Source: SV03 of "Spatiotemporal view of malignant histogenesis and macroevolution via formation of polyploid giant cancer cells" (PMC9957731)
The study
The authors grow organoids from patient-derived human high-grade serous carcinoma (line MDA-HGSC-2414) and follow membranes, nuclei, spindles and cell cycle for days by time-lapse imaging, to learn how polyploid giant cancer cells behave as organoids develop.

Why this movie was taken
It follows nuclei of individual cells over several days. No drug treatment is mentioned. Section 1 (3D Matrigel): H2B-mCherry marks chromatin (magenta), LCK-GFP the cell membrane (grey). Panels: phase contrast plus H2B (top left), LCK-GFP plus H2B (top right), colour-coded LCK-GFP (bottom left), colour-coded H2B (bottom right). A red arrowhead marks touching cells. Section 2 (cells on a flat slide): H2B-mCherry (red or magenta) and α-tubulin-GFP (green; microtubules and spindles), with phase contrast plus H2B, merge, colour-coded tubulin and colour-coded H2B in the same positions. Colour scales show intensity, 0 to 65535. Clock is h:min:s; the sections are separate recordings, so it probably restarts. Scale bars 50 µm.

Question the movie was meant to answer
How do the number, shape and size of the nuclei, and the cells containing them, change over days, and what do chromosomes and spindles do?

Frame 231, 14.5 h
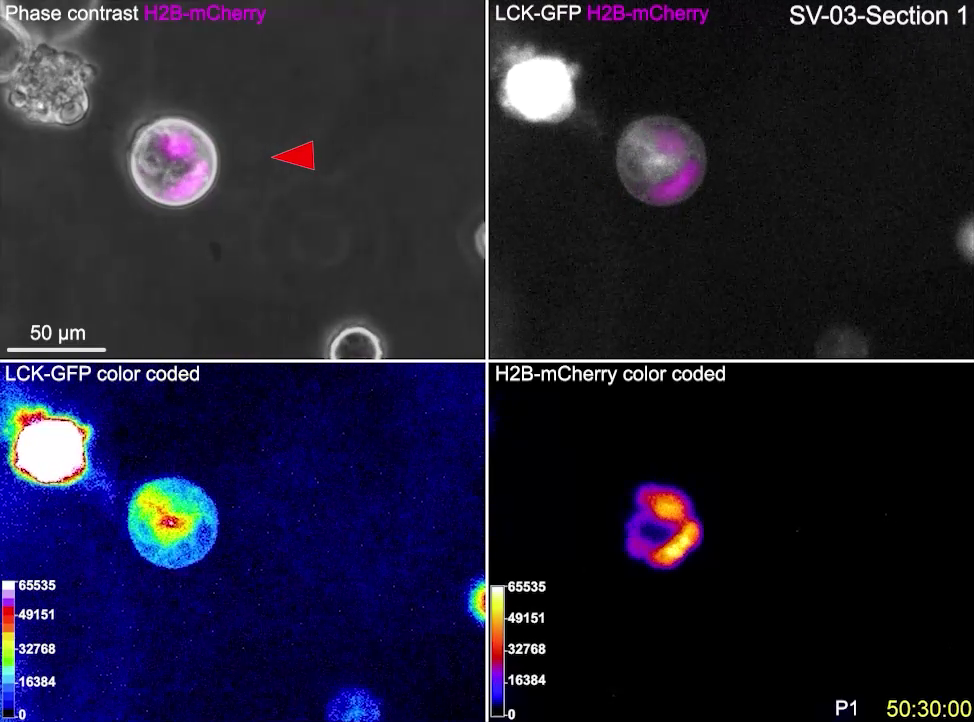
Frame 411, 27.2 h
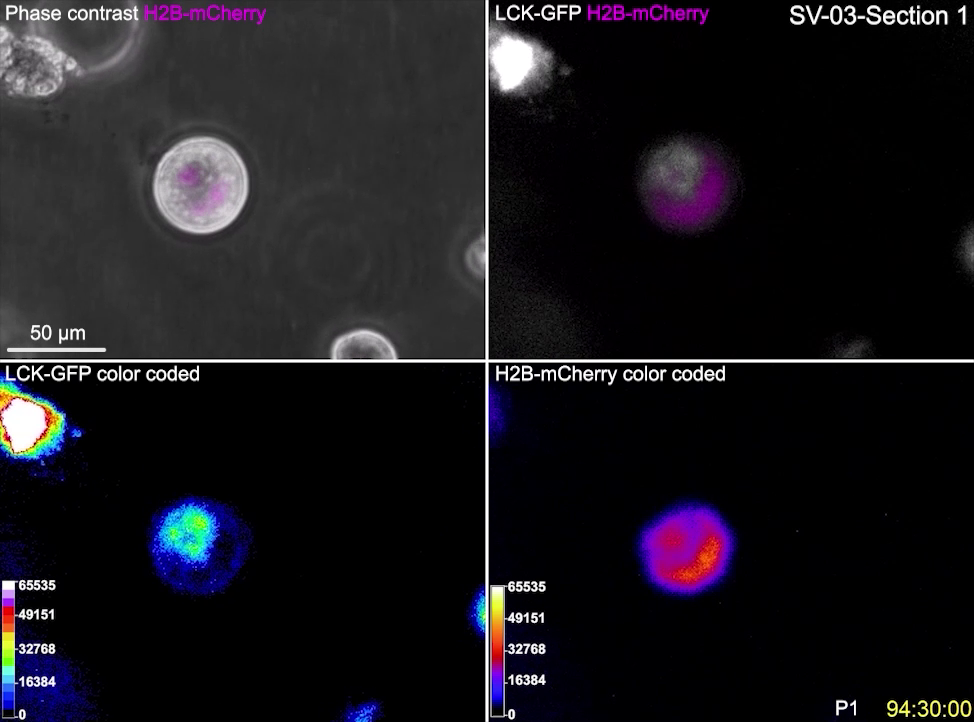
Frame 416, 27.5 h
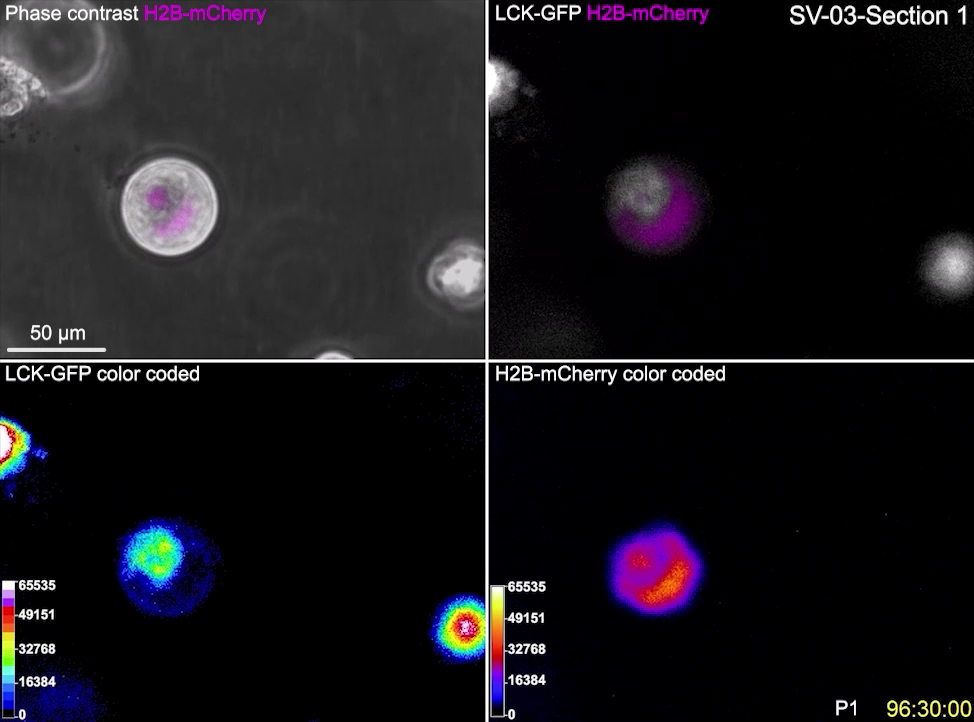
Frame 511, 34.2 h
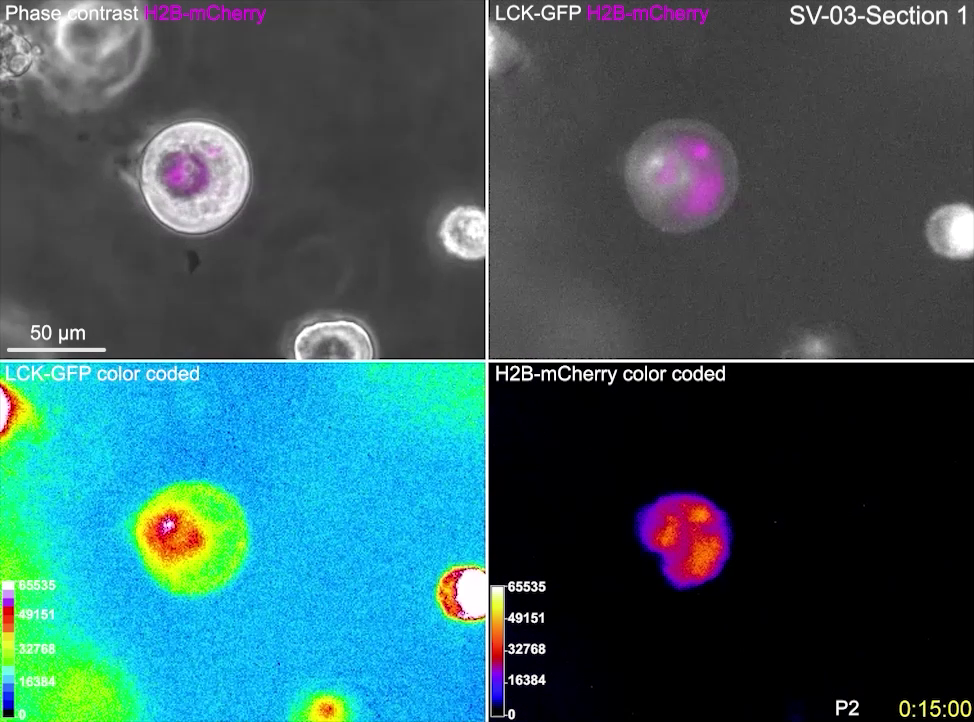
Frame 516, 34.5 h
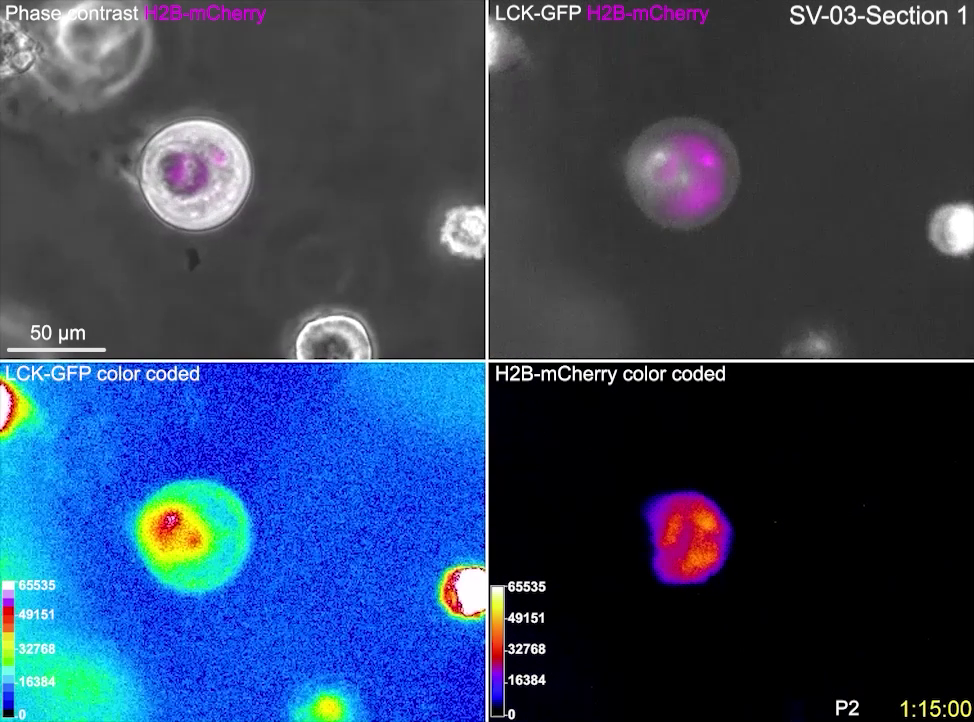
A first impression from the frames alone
A small, dim chromatin body is pushed to the giant cell's surface at two of its mitoses, as if mitosis squeezes out an enclosed cell. Seen: a bulge with a dim nucleus appears at 38:30 (P1) and sinks back by about 45:30. At 60:15-61:15 (P2) a small H2B-mCherry body keeps its own LCK-GFP ring while the host's LCK-GFP disperses, lies in a surface bulge at 63:15 and is outside from 65:15. The original partner also had a dim nucleus. Established: nuclei sharing cytoplasm should receive the same newly made H2B, and host rounding raises cortical tension. Inference: the dim body may be the enclosed partner or its progeny, with host mitosis acting as a repeated expulsion force that fails once and succeeds once. That would place one cell inside another across several polyploidising cycles. Not shown: that the two dim bodies are the same, because the P1-P2 gap is of unknown length.

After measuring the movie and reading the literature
Membrane-wrapped nucleus leaves giant cell during one mitosis
In one giant ovarian cancer cell, a small membrane-associated nucleus moved out through the edge during one of four mitoses and later shrank outside; why it left, and whether it had been an enclosed cell, is untested.

A giant cell in Matrigel absorbs a neighbour and then goes through four large, failed mitoses. The first reader proposed that mitosis squeezes out an enclosed cell, failing once and succeeding once. The count is one lasting exit in four mitoses of one cell, one ambiguous bulge and two mitoses with nothing left outside. The tests that would settle cause and origin, z-stacks, two-colour lineage and contractility inhibition, cannot be run on this movie.

The late exit is real. Early in the fourth mitosis a compact nucleus with its own phase outline and LCK-GFP signal lies about 13 µm inside the host edge, while the host chromosomes form one spiky, undivided mass. It then moves to the edge, sits in a surface bulge, briefly overlaps the host again, and later lies about 8 µm outside. At about 92-97 h it shrinks and brightens beside a fragment, which looks like a dying nucleus, though focus may contribute. Its H2B signal changes as much as the host's over the same hours (+21% and +22%), so that measure does not show that it is inert or separate. A small H2B-negative appendage had occupied the same patch of surface for more than ten hours.

The early event is weaker. At the first giant mitosis the cell throws out lobes and one persists with a dim nucleus as bright as the absorbed neighbour's. A regressing lobe, or a body leaving focus, fits as well: the host enlarged when the neighbour entered but showed no step when the bulge 'sank back'.

The paper illustrates this cell. Fig. 3A arrows the membrane-ringed nucleus and calls it a fecundity cell made in the fourth endomitosis. In the pixels the body is wrapped before chromosomes visibly separate, which mildly favours an older inclusion. Against this stand a chromatin neck toward the host, host-like brightness and an untracked jump from earlier spots. The authors' reading stays open. Supplementary Fig. S4, which shows this cell, could not be opened.

In SV02 surface lobes swell during one host mitosis, but the cell labelled released was already peripheral. Release of entotic cells and disturbance of host mitosis by inner cells are published. Six searches found no report of host mitosis triggering release, which is a limited search.

Seen: outward movement in mitosis, staying outside, shrinkage. Inferred: prior enclosure. Untested: pressure as the cause. Unsupported: descent from the absorbed partner.

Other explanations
1. Host chromatin (unaligned chromosomes, micronucleus or nuclear bud) wrapped by membrane in the abnormal mitosis; the authors' reading, 'fecundity cell generated during the fourth round of MEM'. About 35%. For: MEM scatters chromosome clusters; H2B neck at 61:15; spots beside the host nucleus at 57-59 h; similar H2B brightness and similar later H2B change. Against: wrapped body and phase outline precede visible chromosome separation.

2. P2 body or appendage was always outside, above or below the host, and came into view as the host rotated and rounded. About 15%. For: widefield, changing Z; surface appendage for over 10 h before; overlap with the outline at 64:15. Against: sharp outline about 13 µm inside the fitted edge at 60:15, then outward movement.

3. Display, saturation or splice artefact as sole cause of the P2 event: about 5%. Against: H2B and phase agree; not at the P1-P2 splice.

For the P1 bulge separately: (a) cytokinetic lobe of the failed multipolar division that regressed, about 40% - several lobes at 37:30; against, nucleus as dim as the partner's; (b) partner or body slipping in and out of focus, about 40% - blurring, no host-size step; (c) enclosed partner pushed out transiently, about 20% - matching 24k v 22-23k, but dimness alone does not fix identity.

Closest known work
Nearest: PMC9957731 (opened; source). Same cell and same body, labelled a newly made fecundity cell; also a fecundity cell labelled released at host metaphase in another organoid. Left as new: this body's exit and shrinkage, and that it is wrapped before visible chromosome separation, n = 1.

PMC6076230 (opened in passages): engulfed cells interfere with host division, giving multinucleation and tripolar mitosis; inner cells escape, divide or die, escape often following the inner cell's own division. Differs: passages read do not tie escape to host mitotic rounding; 2D A431 cells.

PMC10907354 (opened in passages; review): 12-18% of entotic cells are released, some divide inside. Differs: no host-mitosis trigger in the passages read; released cells look normal and can divide.

PMC5505699 (abstract only): mitosis drives entry by entosis, the opposite direction.

PMC9816111 (abstract only): membrane-enveloped nuclei inside dividing cells, disrupted mitosis.

PMC2535564 (abstract only): phagocytic cargo shared out at host division, not expelled.

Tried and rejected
- 'The released body is inert because it gains no H2B while the host gains 47%': rejected on recheck. The windows differed; over the same window (72:15 to about 109 h) body +21%, host +22%.
- 'The P1 bulge sinks back into the host': no step in host radius, although the same fit saw the partner's entry; rounding and growth limit it.
- 'Partner identity from dim H2B': 24k matches, but by 22-34 h clearly resolved nuclei mostly read 40-54k, and out-of-focus nuclei dim too.
- 'Repeated expulsion': two further mitoses show none.
- SV02 as a repeat: the cell was already peripheral.
- First circle fit discarded, radius capped at 37 px.

